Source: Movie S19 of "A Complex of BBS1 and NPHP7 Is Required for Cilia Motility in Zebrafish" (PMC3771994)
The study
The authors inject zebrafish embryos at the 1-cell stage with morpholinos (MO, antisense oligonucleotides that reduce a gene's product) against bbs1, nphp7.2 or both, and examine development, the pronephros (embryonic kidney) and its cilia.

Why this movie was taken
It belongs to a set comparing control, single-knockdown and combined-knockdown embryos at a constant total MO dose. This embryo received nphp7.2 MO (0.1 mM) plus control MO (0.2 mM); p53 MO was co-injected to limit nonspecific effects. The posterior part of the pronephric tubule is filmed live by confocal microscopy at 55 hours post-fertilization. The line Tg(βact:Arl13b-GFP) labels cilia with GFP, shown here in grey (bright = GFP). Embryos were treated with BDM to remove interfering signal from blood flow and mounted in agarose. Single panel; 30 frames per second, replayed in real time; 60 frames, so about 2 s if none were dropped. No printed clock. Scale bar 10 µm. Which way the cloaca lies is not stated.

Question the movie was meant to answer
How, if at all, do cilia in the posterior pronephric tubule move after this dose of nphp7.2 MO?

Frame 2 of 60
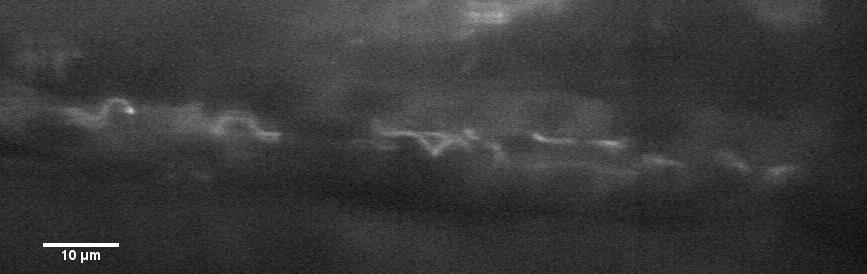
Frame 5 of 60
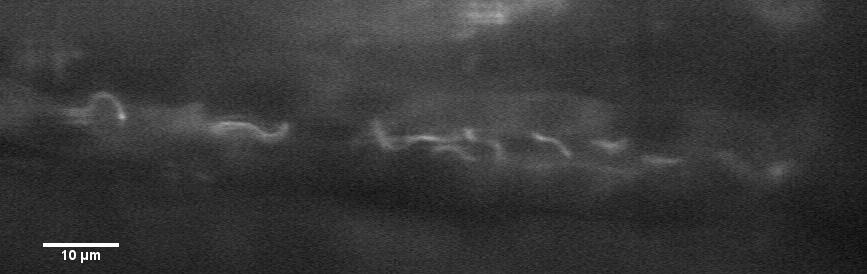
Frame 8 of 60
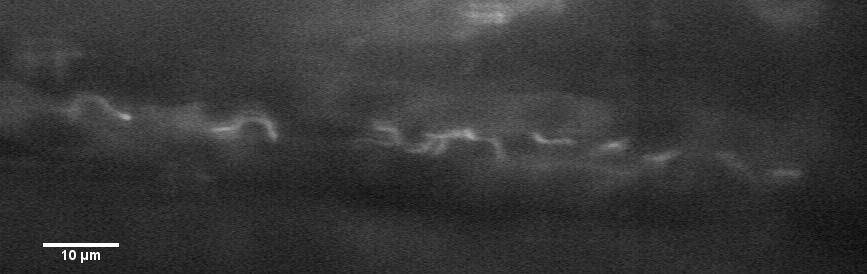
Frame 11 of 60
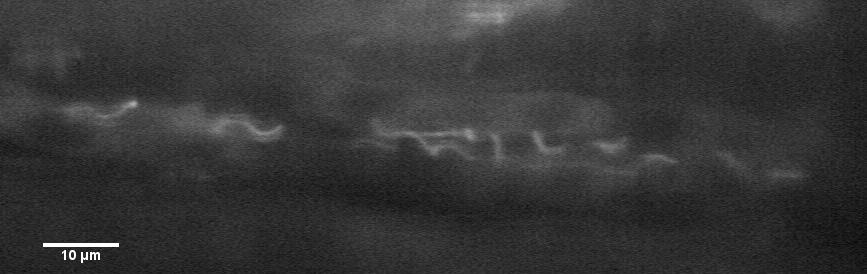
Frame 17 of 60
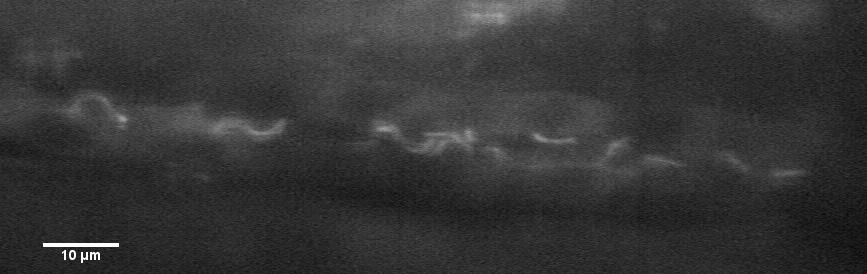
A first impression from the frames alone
One cilium's sampled cycle shortens progressively from near-standstill, then settles at about four frames. Seen: this cilium hooks down across the lumen in almost every sampled frame from 2 to 12. It then stands across the duct near frames 19, 27, 33, 38, 42-43, 46, 54 and 58-59. The intervals run roughly 8, 8, 6, 5, 4-5 and 4 frames, then stay near 4 (the frame 50-51 pose is partial). Inference: this looks like an ordered chirp rather than random jitter. It could be a beat slowing from nearly 30 Hz to about 22-23 Hz, one speeding up from just above 30 Hz, or a nearly stalled cilium starting up to about 7-8 Hz. Known: 30 frames per second cannot separate these. A start-up or a drift to a plateau within 2 s would be an unusual view of frequency control in one pronephric cilium. Capture by a neighbour's rhythm or rhythmic pushing are other options.

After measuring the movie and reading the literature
One kidney cilium's filmed rhythm drifts, then steadies
In a 2-second film of a zebrafish embryonic kidney duct, one cilium first looks almost still and then seems to cycle about seven times a second, probably because a real beat near 30 per second drifted by about a quarter while the camera took 30 pictures per second; whether it slowed or sped up is not settled.

The deciding test, a film at 250 or more frames per second, cannot be run on these data, and a test for the cilium's fixed end did not support the base position I first assumed. The claim is therefore narrow.

What is seen: the cilium beyond the bright spot of the central cluster lingers in hooked or upright poses in frames 2-13, then cycles ever faster until it repeats about every four frames. Its apparent rate goes from 0.02 Hz in frames 2-15 to 2.9, 4.9, 6.4 and then about 7.4 Hz. In 48 of 48 decoder settings the early rate is within 0.06 Hz of zero and the late rate 7.0-7.1 Hz. Constant-rate noise rarely gives this (p 0.0012 or less), though a strict circular shift gives p = 0.032. Cilium A keeps its rhythm throughout, so frame timing is sound.

What it means: at 30 frames per second a cilium beating near 30 Hz looks still. In all 48 settings the target runs backward by over 0.4 cycle in frames 10-15, natural for a beat crossing 30 Hz and odd for a start-up. Neighbours in control movie S14 show opposite apparent bend travel, and A and B here show bends running toward their quiet ends, so this kind of illusion probably affects the set. I put 75% on a beat that began near 30 Hz and drifted by about 7 Hz. Slowing to about 22.6 Hz is my first choice (50%), because A and B would sit near 25-27 Hz. But the always-bright part of the target is at its lower right; if that is its base, the beat sped up (25%) or truly started slowly (17%).

How unusual: 1 of 5 well-decoded cilia drifts this much; the other four vary by 1.0-2.8 Hz, including two in a control embryo. Poorly decoded cilia could hide more. Capture by a neighbour is unlikely, since adjacent patches peak at 3.8-4.8 Hz. Cause is untested, and one cilium says nothing about nphp7.2.

The source paper describes motility in words; Figs 6, 7 and S9 show cysts, cilia form and recording sites, not beat rate. Single algal flagella are known to wander in frequency and low frame rates to mislead. What is left as new is a possible fast, quarter-size drift in one zebrafish kidney cilium, unproven at this frame rate.

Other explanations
(1) Nearly stalled cilium starting up to 7-8 Hz: about 17%. For: literal reading; a lower-right base would make the late bend travel forward. Against: backward steps at frames 10-15 (48 of 48 settings). Contrast of matched upright poses does not decide (32-36 early v 25-34 later).
(2) Speeding up from about 30 to 37 Hz: about 25%, included in the best explanation as its second branch. For: lower-right always-bright part. Against: neighbours would be near 25-27 Hz.
(3) Chance phase jitter at constant rate: about 3% (AR(1) p 0.0012 or less; circular shift p 0.032).
(4) Capture by a neighbour: about 3%. Late spectra peak at 7.4 Hz in the target but 4.6, 4.6 and 3.8 Hz in the cluster patches and 4.8 Hz in C. Occasional pushing is not excluded.
(5) Dropped or uneven frames: under 2% (A steady).
(6) Laser onset or BDM as cause: cannot tell. A stays steady and D wanders 1.0-3.8 Hz, against a strong shared effect.
(7) nphp7.2 MO as cause: not supported; 1 cilium in 1 embryo, and 2 of 2 decoded control cilia in S14 also drift, though less.

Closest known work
Nearest, PMC7616081 (opened): single Chlamydomonas flagella filmed at 2000-3000 frames/s show correlated beat-interval fluctuations, slow frequency oscillations and frequency drift under changed light. Same: one flagellum's rate wanders. Differs: alga, properly sampled, control fluctuations called weak.
PMC3973360 (opened): an algal flagellum switches to a mode about 30% faster during slips. Similar size; differs in being a mode switch with changed waveform.
PMC9940908 (opened): zebrafish nose cilia, example pixels near 25 Hz, patchy but relatively constant over 10 min; multiciliated patches rather than one cilium.
PMC9178357 (opened): below 150 frames/s beat-frequency measures were unreliable for fast cilia; same sampling problem, mouse tissue.
PMC9270974 (opened): pronephric cilia filmed at 250 frames/s; no within-cilium drift in the passages read. PMC6008050 (opened): no pronephric frequency in the passages read.
Left as new: only a possible quarter-size, sub-2-s drift in one zebrafish kidney cilium, unproven at this frame rate.

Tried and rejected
Fixed-centre PCA phase failed for A and B and was replaced by template decoding. Main F and S14 L, c, d decode poorly (R often below 0.7) and are left out of the 5; F's apparent rate ranges 8.0-12.4 Hz, so other large drifts could be hidden there. The target's own early windows are also below R 0.7 (0.63-0.75). The tile scan did not list the target among its top tiles, so it is not a valid count of how rare this is. Contrast of matched poses did not separate slow from fast. Minimum projection to find the base went against a top base. Movie S2's early blocks were unreadable through overlap. S21 was only tile-scanned. Searches on BDM and laser effects gave nothing usable.

